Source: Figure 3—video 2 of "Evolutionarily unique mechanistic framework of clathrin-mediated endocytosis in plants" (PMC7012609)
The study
The authors use electron microscopy and live imaging of Arabidopsis thaliana roots and hypocotyls to study how clathrin-coated vesicles form at the plasma membrane and travel into the cell, and test what actin does in this.

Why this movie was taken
It is part of the actin perturbation tests. Epidermal cells of hypocotyls from dark-grown seedlings express ABD2-GFP, which labels actin filaments, and CLC2-mKO, a clathrin light chain; per the paper, small CLC2 spots are endocytic sites and larger CLC2 structures are early endosome/trans-Golgi network. TIRF microscopy shows a shallow layer at the cell surface (about 100 nm). There are four grey-scale panels, left to right: DMSO (mock) ABD2-GFP, DMSO CLC2-mKO, LatB ABD2-GFP, LatB CLC2-mKO. LatB is latrunculin B, an inhibitor of actin polymerisation, at 10 µM for 1 h. The clock at top right is in seconds, from 0.0 to 47.4. Scale bars 5 µm.

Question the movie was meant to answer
How do the actin label and the clathrin spots at the cell surface look and behave over time in LatB-treated cells, compared with mock-treated cells?

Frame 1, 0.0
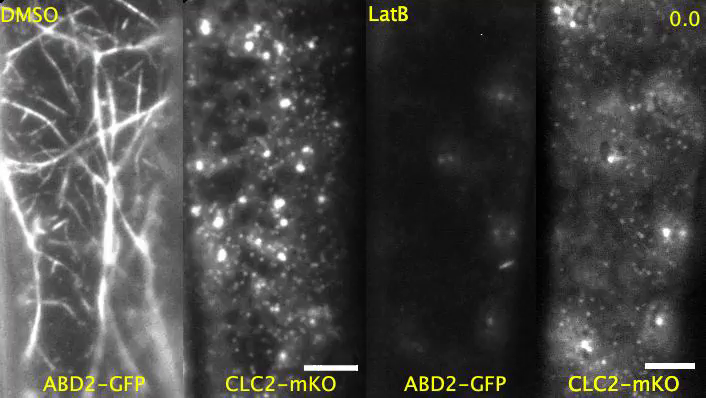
Beneath the plasma membrane of these hypocotyl epidermal cells, a thin cortical cytoplasm carries both actin and the endocytic machinery. Clathrin assembles into coats that pull in membrane cargo as vesicles, which then deliver it to the early endosome/trans-Golgi network. Actin could act at two steps: bending the membrane against turgor, as it does in yeast, or moving vesicles and endosomes afterwards. Latrunculin B sequesters actin monomers, so filaments are lost as they turn over, and the comparison asks which clathrin behaviours survive.

The mock cell has an intact cortical array, with ABD2-GFP marking thick, branching bundles and finer filaments between them. Its CLC2 labels many small endocytic spots and numerous large endosome/TGN bodies scattered through the cortex.

After an hour in LatB, the filament network is essentially gone, leaving one short rod and a few faint patches. Compact foci inside several patches coincide with large CLC2 bodies, even matching both members of a pair about 1.7 µm apart. ABD2-GFP is almost absent from small CLC2 spots, so signal crossing between channels is unlikely to explain all of this; actin or reporter gathered at these bodies is probable. The rod matches no CLC2 body. Small CLC2 spots still dot the membrane, so clathrin evidently remains there without an extensive actin network. Large bodies are fewer, and several sit within diffuse haze. Whether the spots turn over or the bodies move cannot be judged from one frame.

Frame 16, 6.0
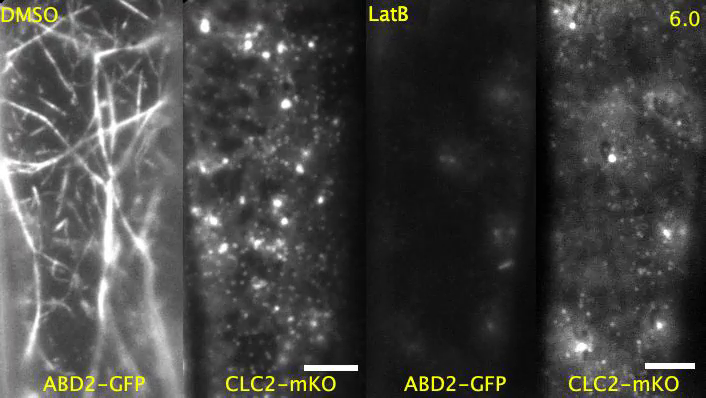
The mock cortex is remodelling on two timescales. Thick actin bundles hold their positions, while finer filaments among them reorganise within seconds: a bright tangle beside the left-hand bundle disperses, and thin, curved strands appear below it. Severing, growth and myosin-driven sliding are all known in plant cortical actin, and this interval does not separate them.

Several large CLC2 bodies in the mock cell shift by a fraction of a micrometre to about a micrometre, change shape or start to leave the illuminated layer, whereas others, including some of the brightest, stay put. This mixed behaviour would fit endosome/TGN bodies alternating between tethering and actin–myosin transport.

In LatB, the few large bodies stay nearly where they were, with only small changes in shape, and the remaining actin rod is also almost static. That would fit filaments normally helping to move them, although many mock bodies barely move either. Small CLC2 spots are not static in either cell: within these six seconds individual spots appear and others vanish at the membrane. Clathrin therefore keeps exchanging at single sites after the network is lost, but six seconds is too short to give endocytic lifetimes.

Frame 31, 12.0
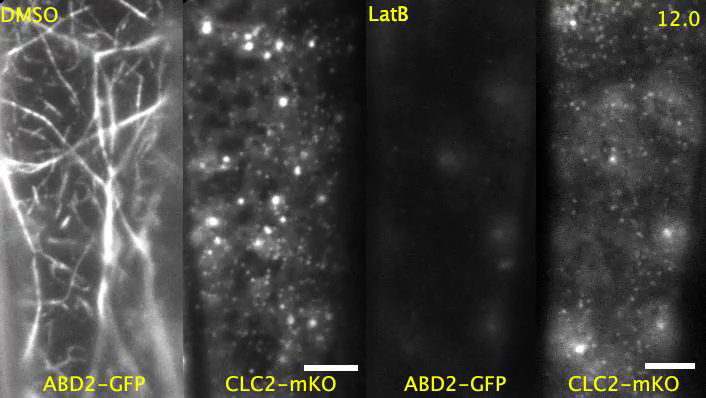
Mock actin continues to split into a stable scaffold and a rapidly remodelled fine mesh. The thick bundles keep their junctions, while thin strands between the left and central bundles lengthen and rearrange into a sparse bridge. Most bright CLC2 bodies, presumably endosome/TGN, stay within a fraction of a micrometre, but one on the left side of the mid-cell cluster travels about 0.9 µm toward its upper neighbours and shrinks as it goes. On the cluster's other side one body starts to fade after about 9 s, probably by moving deeper or changing shape, and a compact new body appears beside it at about 11 s.

In LatB, small clathrin spots and the remaining rod go out of focus in turn. At about 10 s the spots blur while the rod stays sharp; from about 11 s the spots are crisp again while the rod dims and blurs and large bodies soften. This alternation points to a focus shift toward the membrane, so it is not good evidence for final depolymerisation. It would also fit the rod and large bodies lying deeper than the endocytic spots. One member of the paired bodies near the cell's edge drops sharply at the same step, so its loss cannot yet be separated from focus. The large bodies still show little lateral displacement, and small spots continue to appear and vanish singly, though those lost during the focus shift say nothing about turnover.

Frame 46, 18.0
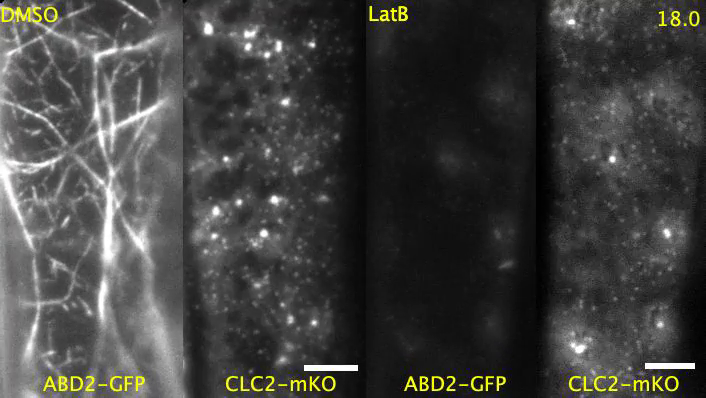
Mock endosome/TGN bodies, as the large CLC2 structures probably are, keep switching between pausing and moving. One in the mid-cell cluster holds until about 14 s, then creeps toward its upper neighbours and speeds up, covering about 0.9 µm by 18 s, nearly half a micrometre of it in the last 1.2 s. Nearby, a compact body keeps brightening until about 15 s and persists, while another toward the cell's edge breaks into faint puncta. Entry into or exit from the illuminated layer and clustering or dispersal could explain these changes. The pause-and-run movement suits actin–myosin transport, though no body is tracked along a filament here. Thick actin bundles again hold, while fine strands multiply and rearrange in the meshes beside them.

In LatB, small spots, large bodies and the rod all blur briefly near 13 s and sharpen together by about 14–15 s, supporting the earlier focus-shift reading: this filament fragment survived. Of the paired bodies near the cell's edge, one recovers fully but the other stays faint, so it has probably dispersed or moved deeper. Other large bodies remain essentially in place; the lowest one resolves into a tight cluster, but does not travel. Once focus is steady, single clathrin spots continue to appear and disappear at fixed positions in both cells, so clathrin exchange continues without the filament network.

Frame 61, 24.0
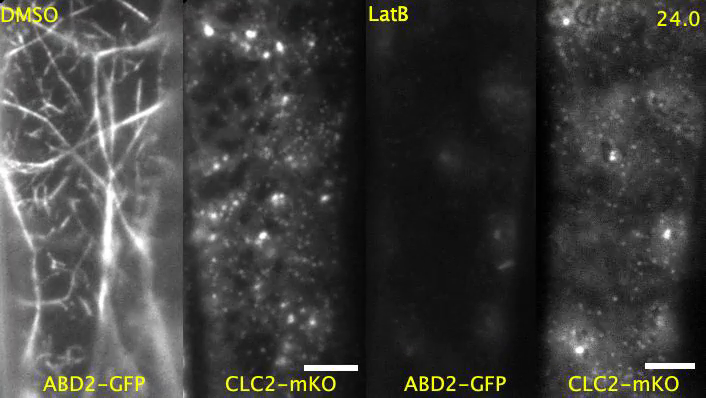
Mock endosome/TGN material now regroups as a population rather than one body at a time. Until about 20 s the mid-cell bodies hold; from 21 s the large ones at its left side dim or divide into smaller puncta, which by 23–24 s form two oblique rows flanking a CLC2-poor zone, probably an organelle or vacuole pressing on the thin cortex. The upper row lies roughly over a thick actin bundle if the panels are registered, consistent with endosomes lining up on a track, though fragmentation, new arrivals from deeper and streaming around the obstacle remain possible. Another large body loosens into a cluster. Meanwhile, fine filaments close into small loops beside the stable bundles.

In LatB, the central body resolves into two adjacent parts and the lowest cluster condenses to one spot, but neither travels. A large body low on the opposite edge loses more than half its brightness between about 22 and 24 s, while its neighbours and the rod stay sharp, so it probably disperses in place or sinks deeper. Such local change without runs fits an actin requirement for long-range movement. Small membrane-level spots keep appearing and vanishing one by one in both cells, with focus steady and the residual rod in place.

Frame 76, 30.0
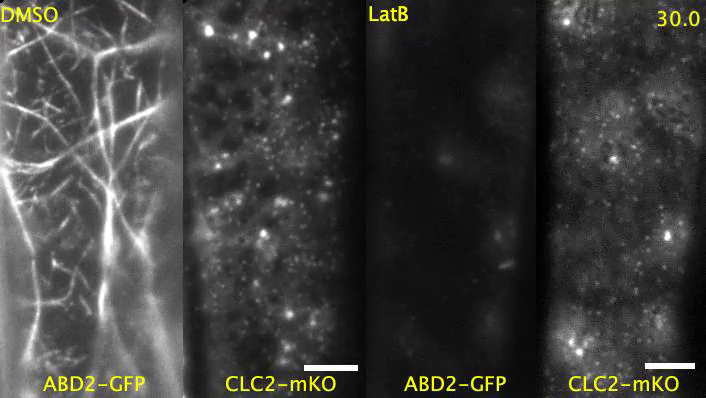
Mock endosome/TGN clusters keep loosening and regrouping without a shared direction, which fits individual bodies moving or changing depth better than streaming of the whole cortex. The upper row beside the CLC2-poor zone holds its place. The lower row starts as separate puncta, then forms a brighter clump by about 28 s and a more diffuse patch by 30 s. Its neighbouring cluster dims and spreads, yet most bodies near the top of the cell barely move, so tethering and mobility coexist. The dark zone itself persists, as expected of an organelle or vacuole beneath. Nearby, a small triangular actin loop collapses into a tangle while the thick bundles flanking it hold, showing how short-lived such fine arrangements are.

In LatB, the lowest cluster reopens into two or three spots by about 28 s, and the central pair again reads as one. This suggests reversible jostling or focus change rather than fusion, still without travel. The body that faded at the opposite edge stays faint after a brief blur near 25 s passes, so its loss was not just focus. The residual rod persists. Single small CLC2 spots continue to be born and lost in both cells, many lasting roughly ten seconds, so the clathrin population at the membrane is being renewed rather than frozen.

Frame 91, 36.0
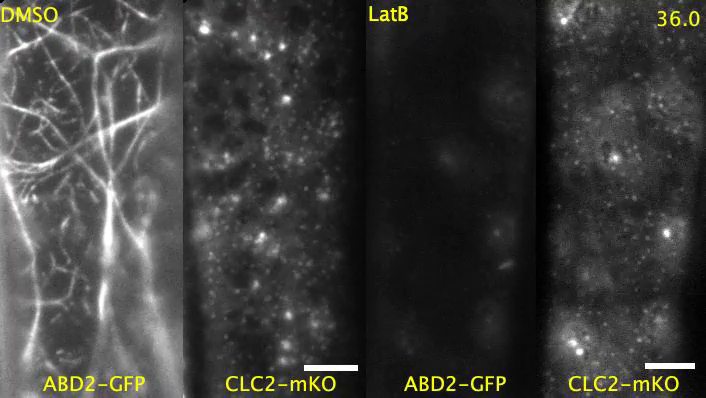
Actin in the mock cell now outlines an organelle. To the right of the main bundle junction, faint ABD2-GFP signal resolves from about 31 s into an oval roughly 2 by 4 µm, crossed by fine strands, and it persists to 36 s. A plastid held in an actin basket would fit this size and form, though without an organelle marker that is a guess. The thick bundles hold, while fine filaments in the lower left mesh bend into new curved loops.

Mock endosome/TGN bodies keep changing individually. A loose body in the upper half compacts into one bright spot without travelling far, the row above the CLC2-poor zone spreads into separate puncta, and a bright body near the top shrinks from about 34.5 s.

In LatB, the central body briefly looks double near 34 s, then single again, strengthening the case for reversible jostling or focus change. The other remaining large bodies and the rod stay in place. Focus is steady here, and small clathrin spots continue to appear and disappear one at a time, as they do in the mock cell.

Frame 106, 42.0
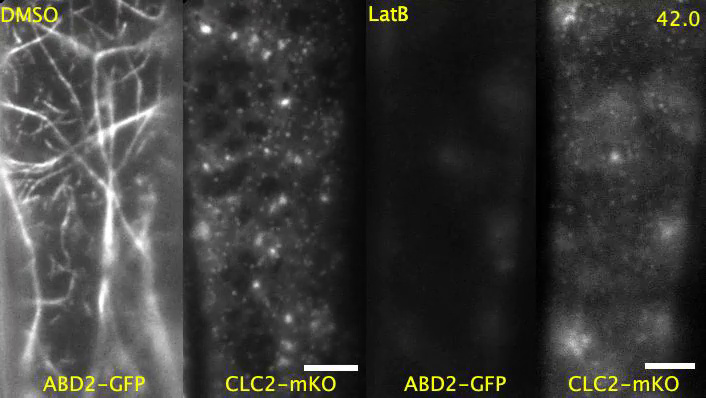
The mock cortex keeps rebuilding its fine actin on a stable scaffold. The thick bundles hold, but below the left-hand bundle crossing, short curved filaments arch into a hook by about 39 s, then form a longer, wavy strand reaching down toward the crossbar by 42 s. The oval beside the main junction becomes patchy, so the proposed actin basket is either loosening or leaving the illuminated layer.

Mock endosome/TGN bodies, as the large CLC2 structures probably are, again change individually. One at the cell's left edge brightens until about 39 s, then fades; mid-cell bodies below the CLC2-poor zone break into smaller puncta, while the row above it sharpens into separate spots. Near the top, three long-stationary bodies lose much of their brightness from about 38 s, while the brightest one beside them holds, so these are individual departures or dispersals, not bleaching or a focus change. Even bodies that stay in place for over half a minute are therefore not permanently anchored in this layer.

In LatB, the rod dims from about 39 s and is only a faint smear by 42 s, as large bodies blur in place and nearly half of the clear small spots drop out together at about 40 s. This joint loss favours defocus over depolymerisation or clathrin disassembly.

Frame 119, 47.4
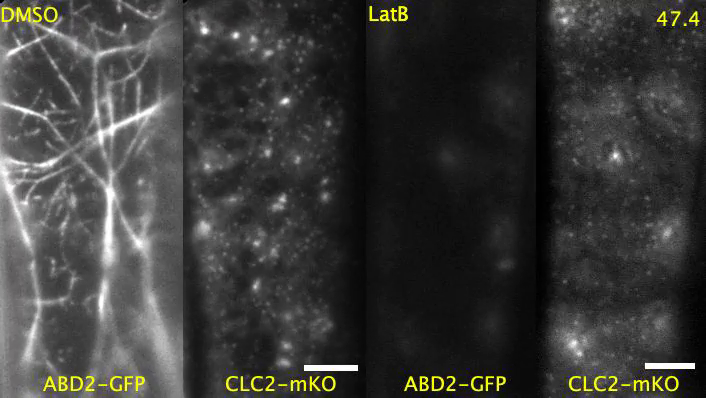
The LatB cell partly regains a compact ABD2-GFP structure, probably the residual rod, near the cell's edge from about 45 s. Its central and lowest CLC2 bodies and many small spots sharpen over the same seconds. This shared return supports defocus as the cause of the earlier loss; the actin fragment and clathrin had not disassembled. The remaining large bodies reappear close to their previous positions, so they still show no long-range travel.

Mock actin keeps its thick bundles while a fine strand in the upper mesh bows into a smooth arc by about 45 s, and the long wavy strand in the lower left breaks into curls. Mock endosome/TGN bodies keep changing: the row above the CLC2-poor zone softens, while the left-edge body brightens again.

Overall, LatB removes the actin network, yet small clathrin spots keep appearing and vanishing at the membrane, often after about ten seconds, much as in the mock cell. This fits continued coat assembly and loss without an extensive actin network, but cargo uptake is not shown. Large bodies differ mainly in their occasional longer moves: about a third of those followed in the mock cell shift more than 0.5 µm within 6 s, but none of the six brightest in LatB do, although typical displacements are alike.

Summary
Clathrin coats form endocytic vesicles at the plasma membrane and also occur on the early endosome/TGN, within a cortex organised by actin. In the mock cell, thick ABD2-GFP bundles kept their junctions from 0 to 47.4 s, while fine filaments formed bridges by 12 s, loops by 24 s and new arcs by 45 s. Most large CLC2 bodies, presumably endosome/TGN, paused, but some shifted, dispersed or regrouped. One moved about 0.9 µm between 6 and 12 s and another about 0.9 µm between 14 and 18 s. Several mid-cell bodies gave way to rows of smaller puncta by 24 s, and three near the top faded from about 38 s. Depth changes could contribute, and slow bleaching dims the whole CLC2 signal.

After an hour in LatB, the filament network was already gone, leaving one short rod and faint patches. The few large bodies jostled, and two faded nearly in place, but none travelled far. Small CLC2 spots kept appearing and vanishing at the membrane in both cells. Losses of sharpness near 10–13 s and 40–45 s affected both markers and largely reversed, so they reflect focus rather than disassembly.

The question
The movie answers this partly. LatB clearly removes the extensive actin network: compare the panels at 0, 24 and 47.4 s. Small CLC2 spots still form and disappear in both cells, clearest from 14 to 38 s, when focus is steady in LatB. Spots followed from appearance to loss lasted a median of about 10 s in the mock cell and 12 s in LatB; the short record, bleaching and detection limits bias these low and do not allow a fair comparison of rates. Clathrin turnover at the membrane thus continues without the network, in line with reports that plant clathrin-mediated endocytosis is actin independent [PMC8691179, PMC11361644]. Loss of a spot could be vesicle departure, uncoating or abortion, and no cargo was labelled, so productive internalisation is not shown.

Large CLC2 bodies are fewer in LatB. Median shifts over 6 s are alike, about 0.15 µm, but 12 of 39 bodies in the mock cell moved more than 0.5 µm and none of the six brightest in LatB did. With one cell per treatment and so few LatB bodies, this only suggests that actin supports longer moves. The study's companion movie with a Golgi marker and CLC2 supports it more strongly: Golgi and CLC2 bodies rearrange within seconds in mock, but stay clumped and almost fixed in LatB.

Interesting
1. Several large CLC2 bodies in LatB sit in diffuse haze, and compact ABD2-GFP foci coincide with them. Endosomes, perhaps with Golgi, may clump once actin no longer spreads them, with residual actin or free reporter collecting there. Clumping is moderately likely, given the companion movie. Crosstalk alone is unlikely, because small CLC2 spots carry almost no ABD2-GFP signal, but single-label controls, a free cytosolic marker, a TGN marker and LatB washout would test it.

2. One actin-like rod survives an hour in LatB and stays in place throughout. It may be a stabilised filament fragment or bundle with little subunit turnover. Its persistence is fairly certain, its nature is not. Photobleaching recovery, a LatB dose series and a second actin reporter would distinguish these.

3. In the mock cell, ABD2-GFP outlines an oval of roughly 2 by 4 µm from about 31 s, which becomes patchy by 42 s. It could be an actin basket around a plastid or another organelle. Confidence is low; co-imaging plastid autofluorescence or organelle markers, with z-stacks, would test it.

